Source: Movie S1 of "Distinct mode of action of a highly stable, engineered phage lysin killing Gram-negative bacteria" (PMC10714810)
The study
The authors examine how lysin 1D10, an engineered protein, acts on the Gram-negative bacterium Acinetobacter baumannii. 1D10 joins four modules: the outer membrane permeabilizing peptide cecropin A, a short flexible linker, a cell wall-binding domain and a peptidoglycan-degrading enzymatic domain. They compare it with cecropin A alone and with truncated versions, in dilute buffer and in human serum.

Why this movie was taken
It is the basic time-lapse of the full lysin in dilute buffer, a condition giving cells a high internal turgor pressure. A. baumannii RUH134 cells in exponential growth were washed in 20 mM HEPES, mixed with 1D10 (final 2 µM) immediately before the experiment, and placed on an agar pad made with the same buffer. Single-panel, greyscale phase-contrast microscopy; there is no fluorescent marker. The printed clock runs from 2 to 20 min over 42 frames; the paper does not state what time zero is. Scale bar 5 µm.

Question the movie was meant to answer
Do the shape and phase-contrast appearance of the cells change during exposure to 1D10, and if so how, where on the cell and when?

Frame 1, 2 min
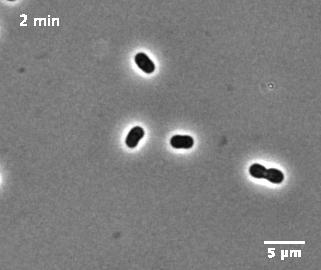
These *Acinetobacter baumannii* cells are holding a dense cytoplasm under turgor behind a three-layered envelope: an outer membrane that keeps large proteins out, a thin peptidoglycan mesh that bears tension, and an inner membrane that retains solutes. In 20 mM HEPES, water is drawn inward and the envelope, mainly the peptidoglycan with help from the outer membrane (shown in *E. coli*; PMC10469335), must resist the pressure. 1D10 targets both outer layers: its cecropin A module should breach the outer membrane, letting the binding and enzymatic domains reach and cut the peptidoglycan. The experiment asks whether, and where, the envelope then gives way.

At 2 min all four fully visible cells still look intact. They are smooth, plump short rods without bulges, and phase-dark, meaning they retain concentrated, refractile cytoplasm. The culture was evidently growing: one cell is a dividing pair whose neck is still about 1.2 µm wide against about 1.7 µm at the daughters, one has a slight waist, and another is indented on one flank, probably earlier division stages. Septa, where peptidoglycan is being built and remodelled, could be weak points, but nothing here shows that yet.

The lysin is already present, so this is not an untreated baseline. Phase contrast cannot reveal small outer-membrane lesions or partial wall cutting; what it shows is that no gross rupture or content loss has occurred.

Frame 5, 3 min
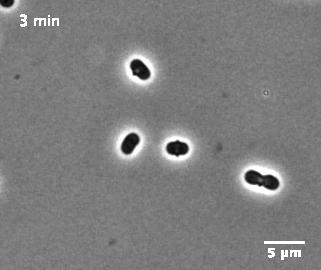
The cell envelope is now giving way, and it does so at mid-cell, where cells divide. The lone cell off to one side reacts first, pushing out a small knob on one flank near its middle. Moments later the shallow waist of the central cell reverses into paired bumps on opposite sides, as if a band around its circumference had yielded, and in that same step the rod shortens by about 3%, so stored wall tension or turgor has partly been released. By 3 min the constricted pair also has a small protrusion at its neck. The remaining cell shows no distinct bulge, so timing varies between cells.

Most likely 1D10 has crossed the outer membrane and cut enough peptidoglycan for turgor to push the membrane outward. Division-site wall may be weaker, or the outer membrane may be breached there first: in *E. coli* another cationic peptide, LL-37, binds first at septa and permeabilises septating cells earlier (PMC5509375). Blebbing by cecropin A alone is a less likely source, because cells in the paper's cecropin-only movie in dilute buffer form no such bumps, but this movie cannot exclude it.

The cell bodies stay phase-dark, so bulk cytoplasm is retained. A paler spot beside the first knob may be local dilution or the bulge seen partly face-on.

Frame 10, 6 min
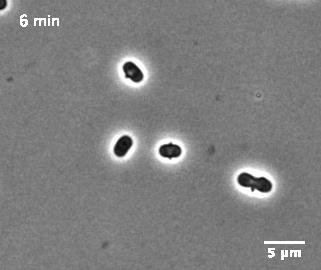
The envelope failure stays confined to the division zone and progresses slowly, without bursting, while the first cytoplasmic density is lost beside the lesions. In the constricted pair, the neck partly fills out and its small bump lengthens into a thin peg, mostly by 5 min. The central cell keeps its opposed bumps, now narrower and more nipple-like, while the cytoplasm between them clearly pales. The lone cell's pale spot beside its knob grows brighter and wider, whereas the fourth cell stays fully dark and still has no clear protrusion.

That contrast ties density loss to the cells whose envelope has already yielded. The rods do not swell, and their poles remain phase-dark, so most of the wall still bears load and much cytoplasm is retained. Probably 1D10 has opened small gaps in the septal peptidoglycan, through which turgor pushes membrane. The slow growth suggests that the membrane holds, or that some pressure has been relieved by solute leakage; phase contrast cannot tell which.

The paler mid-cell zones are probably early local dilution of cytoplasm, with bulges facing the viewer a possible contributor. Their steady strengthening makes focus flicker an unlikely explanation.

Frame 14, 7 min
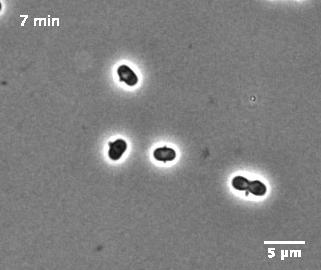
The last intact-looking cell now gives way, so all four fully visible cells have a local envelope failure. Its flank first rises as a slight shoulder still at 6 min on the clock, then becomes a distinct knob by 7 min, and its rod shortens by about 4% over the same frames, as if wall tension fell when the membrane was extruded. The knob lies close to mid-cell, which strengthens the case for the division zone as the weak site, although this cell had shown no deep constriction. Its delay probably reflects how quickly 1D10 crossed its outer membrane or how much remodelling its wall was undergoing.

In the cells that yielded earlier, the cytoplasm keeps losing density around mid-cell. The central cell's pale zone broadens toward both poles while its bumps stay small, and the constricted pair pales around its neck, where the peg's base thins and its tip looks nearly detached. Leakage is the likelier cause: net water entry should lengthen or widen the rods, and they do neither. A purely face-on bulge explains the broadening less well. The newly failing cell has only begun to lighten, which suggests that protrusion precedes dilution. No cell has burst.

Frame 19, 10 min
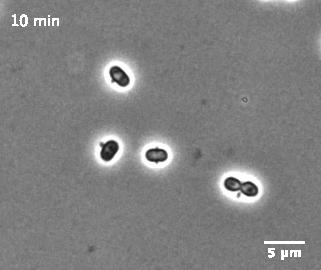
The cells now lose cytoplasmic density steadily, without new bulges or bursting. In the central cell the paling extends through most of the interior, leaving a darker rim and poles, and both daughters of the constricted pair grow paler. The lone cell's pale zone also enlarges. The rods shrink slightly rather than swell, and the pair's neck draws in from about 1.2 to 1.0 µm while its daughters keep their width. Swelling therefore cannot explain the paling; more likely cytoplasmic solutes and some macromolecules leak through a compromised inner membrane, and the neck relaxes inward as pressure falls, while the remaining wall preserves the rod shape.

The last cell to yield supports protrusion before dilution: its broad shoulder narrows into a knob on a thin neck by about 8 min, and its interior then lightens patchily, though it remains the darkest cell. Falling turgor could let the flank relax as membrane stays extruded. The pair's peg now looks separated from the neck but stays beside it, so a thin tether or confinement by the agar is possible. Phase contrast cannot identify the leaking material. The companion cecropin-only movie shows similar paling without bulges, so the peptide module alone could open the inner membrane.

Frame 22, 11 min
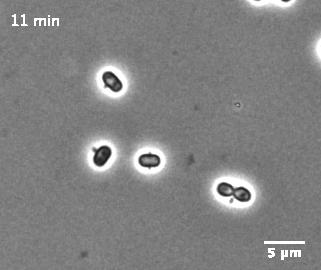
The cells keep losing cytoplasmic density at an unchanged pace, and no new envelope site gives way. The central cell is furthest along: its interior is now almost evenly pale from pole to pole inside a dark rim, no darker than the surrounding agar, and its paired bumps are, if anything, slimmer. Such even paling suggests that leakage now affects the whole cytoplasm rather than a pocket near the mid-cell lesion. Its kept rod outline shows that enough wall remains to hold shape, but not how strong that wall is, because a leaking cell probably carries little turgor to test it.

The lone cell pales as well but stays uneven, with a pale middle and a fainter pale patch toward one pole separated by a darker band, perhaps condensed nucleoid or residual dense cytoplasm. The last cell to yield lightens too, yet remains darkest with its stalked knob still attached, so it still lags. Both daughters of the constricted pair pale as fast as the central cell did earlier, each with a darker patch left inside, while the peg stays beside the neck. Staggered, gradual paling fits leakage better than sudden rupture.

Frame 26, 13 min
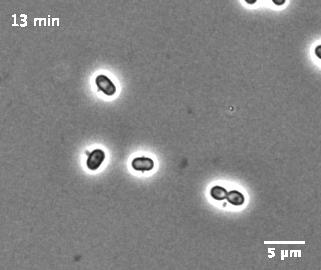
The damaged cells go on leaking, with no new bulge, rupture or loss of rod shape. The lone cell and both daughters of the constricted pair now become about as pale as the surrounding agar, as the central cell did roughly two minutes earlier, so loss of density from the whole interior is shared and only staggered in time. The central cell gains least over this interval, which may mean that its most mobile contents have already gone. All four cells pause together near 12 min and then resume, so that brief halt is more likely optical than biological. The cells' dark rims and strong halos do not tell how much material remains, because cells paled by cecropin alone in a companion movie look much the same.

The last cell to yield is still catching up: its interior lightens around a dark spot, perhaps condensed cytoplasm or nucleoid, while its stalked knob stays attached but grows fainter, as does the lone cell's. The protrusions therefore seem to lose density along with the bodies. The pair's neck keeps drawing in. Its peg stays beside the neck, but because the whole field drifts together, this does not prove a tether.

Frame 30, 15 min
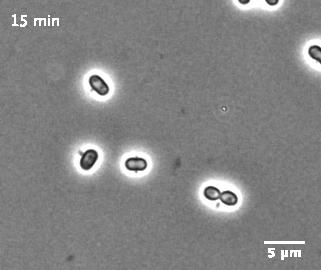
The cells keep losing cytoplasmic density, with no new bulge, rupture or loss of rod shape. All four pale together by a similar amount over these two minutes, which fits a leak that is still running rather than contents that have equilibrated. The lone cell's pale areas spread toward both poles, though a faint darker band still separates them, and both daughters of the constricted pair brighten inside. The central cell now divides into two pale lobes with a darker band between them, on the line joining its paired bumps. That band could be a partial septum or dense material held at the division plane.

The last cell to yield pales as fast as the others but still has the darkest interior and keeps its stalked knob, so its late start has not been made up. Its lag therefore needs no smaller leak in the inner membrane; a later beginning is enough to explain most of it. The bumps and knobs neither grow nor retract, though they fade, as expected if little turgor remains to drive them, although resealed membrane could also hold them steady. A further cell drifting into view also has a pale interior, so the density loss is probably not peculiar to the four followed here.

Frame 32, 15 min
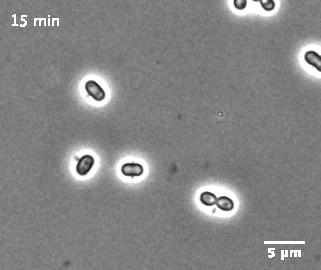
The four followed cells pale slightly further over this interval, which lasts less than a minute, in keeping with the leak already under way; so short a step alone could not be told from optical variation. Their rods keep their length and width, the bumps and stalked knob stay in place, and the peg remains beside the neck of the constricted pair. Such stable outlines fit cells that have lost most of their turgor, with enough wall left to hold their shape, although resealed membrane would look the same.

The last cell to yield lightens most, around its dark central spot. The spot persists, so it is probably a real internal structure, such as condensed nucleoid or cytoplasm, rather than noise. The darker band between the central cell's two pale lobes also stays.

More of the cell entering at the edge is now visible. It has a pale interior and a slight waist but no clear bulge on the exposed part, so its lesion site cannot yet be judged.

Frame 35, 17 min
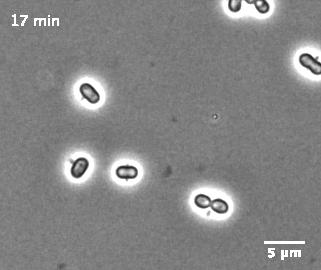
The four followed cells continue to pale, and a fifth cell can now be judged. The last cell to yield has by about 16 min become as pale as the surrounding agar on average, some six minutes after the central cell, although it bulged only about three and a half minutes later; so besides starting late it seems to have leaked more slowly at first. It remains the darkest cell, around its central spot, and keeps its stalked knob.

As drift brings more of the edge cell into view, a small knob appears beside its waist, next to an already pale interior. The knob was probably there before it was exposed, so its timing is unknown, but its position strengthens the case that 1D10 opens the envelope preferentially at the division zone, and the paling again accompanies a local lesion.

The central cell's two lobes brighten on either side of the darker band joining its paired bumps. This could be a partial septum or envelope material left at the division plane, though focus could exaggerate it. Rod outlines hold throughout, so continuing leakage without wall collapse still fits best.

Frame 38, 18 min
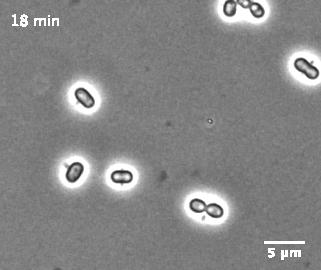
The four followed cells keep their outlines but go on losing density, all by a similar step within about a minute and a half, so the leak has not reached its end. Knobs neither grow nor retract. The last cell to yield keeps its darker interior, central spot and stalked knob, so it probably still retains more dense material than the central cell. Interiors are now brighter than the surrounding agar, where phase contrast no longer reports density in simple proportion.

The band joining the central cell's paired bumps persists and stands out more as the lobes brighten, which makes a real division-plane structure, perhaps a partial septum, more likely than a momentary focus effect. If so, the bumps mark the edge of that plane, where wall synthesis and splitting enzymes normally work and 1D10 may find the peptidoglycan easiest to open.

The fifth cell is now fully exposed, with one clear small knob at its waist, no visible polar bulge and a moderately pale interior. It therefore shows the same mid-cell pattern. A cluster at the edge also has pale interiors, but the small body between its cells could be a bulge or a partly hidden daughter.

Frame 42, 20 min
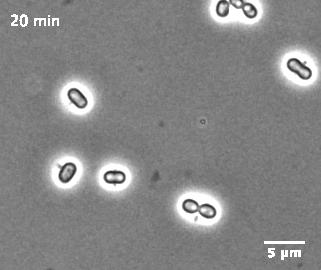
The cells end the movie still paling: over these last two minutes no new bulge forms, none grows or retracts, and no cell bursts or loses its rod shape, but every followed interior lightens further, so no endpoint is reached. The central cell now gains little and keeps two pale lobes split by a darker band between its paired bumps. Because the band has lasted several minutes, it probably reflects division-plane structure. The last cell to yield gains most while keeping its stalked knob, dark spot and darkest interior, so the cells are drawing closer but have not converged on one state. The pair's neck has narrowed to roughly half its starting width.

Across the five cells that can be judged, protrusions lie at or near mid-cell; in the four followed from the start, gradual loss of cytoplasmic density comes after. This fits turgor pushing membrane through peptidoglycan weakened at the division zone, with leakage afterwards, while the remaining wall holds a slightly shortened rod. That mechanism, the loss of turgor and cell death remain inferences: this movie has no untreated or cecropin-only cells, and phase contrast reports neither membrane permeability nor viability.

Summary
*A. baumannii* resists turgor with peptidoglycan and outer membrane, both targets of 1D10. At 2 min, with lysin already present, the four followed cells are smooth and phase-dark. Between 2 and 3 min three of them push out small protrusions at mid-cell: the lone cell on one flank, the central cell on both sides of its waist, and the constricted pair at its neck. The fourth yields at 6–7 min. The central and fourth rods shorten by 3–4% as they bulge, as expected if tension is released. Turgor probably extrudes membrane through wall weakened at the division zone.

The cytoplasm then loses density, first around mid-cell (from about 3–6 min) and later throughout. Interiors become as pale as the surroundings at 10–11 min in the central cell, about 13 min in the lone cell and pair, and 16 min in the fourth. Paling continues to 20 min without a plateau; the central cell slows, while the fourth catches up. No followed cell bursts or swells. The three single rods end 5–9% shorter and the pair's neck narrows to about half its width, so the remaining wall still holds shape under falling pressure. In *E. coli* treated with the peptide LL-37, similar shrinkage accompanies membrane permeabilisation (PMC5509375). Leakage through the inner membrane is the likely cause of paling, but it was not measured.

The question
Yes, both shape and phase appearance change. Shape changes locally: small bulges arise at or near mid-cell, including division constrictions, by 3 min in three cells and at 6–7 min in the fourth. Phase density falls afterwards, spreading from mid-cell and continuing to 20 min, without bursting. The 2 and 7 min frames show the bulges; 7, 13 and 20 min show the paling. A fifth cell, already altered when it came into view, fits the pattern.

The movie answers what, where and when clearly for these few cells. It has no control of its own and time zero is undefined. The companion movies in dilute buffer help: cells given cecropin A alone, or cecropin A with the binding domain, pale without such bulges, so the bulges probably need the enzymatic domain while the peptide alone can cause paling. Another 1D10 movie shows protrusions at the facing poles of two neighbouring cells, so mid-cell is not the only site; those poles may come from a recent division. Mechanism and cell death are not shown directly.

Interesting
1. A darker band joins the central cell's paired bumps from about 13 min, and the last cell to yield keeps a dark internal spot. These could be a partial septum and a condensed nucleoid. Both persist, but their identity is uncertain because focus and cell thickness affect them. Membrane, DNA and fluorescent D-amino-acid labels would test this.

2. The pair's neck protrusion becomes a peg that looks detached by about 8–10 min, yet it stays beside the cells to 20 min and fades. It may be a released, resealed vesicle or remain on a thin tether. The separation is fairly clear, its nature uncertain. Membrane dye with electron microscopy, or gentle flow, could distinguish these.

3. The fourth cell bulges about three and a half minutes after the central cell, on the flank opposite its visible indentation, and stays darkest to the end. Susceptibility may follow local wall synthesis or lysin entry rather than constriction depth; LL-37 attacks septating *E. coli* first (PMC5509375). The delay is clear, but one cell cannot establish a cause. Labelled 1D10 imaged with cell-cycle and permeability markers in many cells would test it.

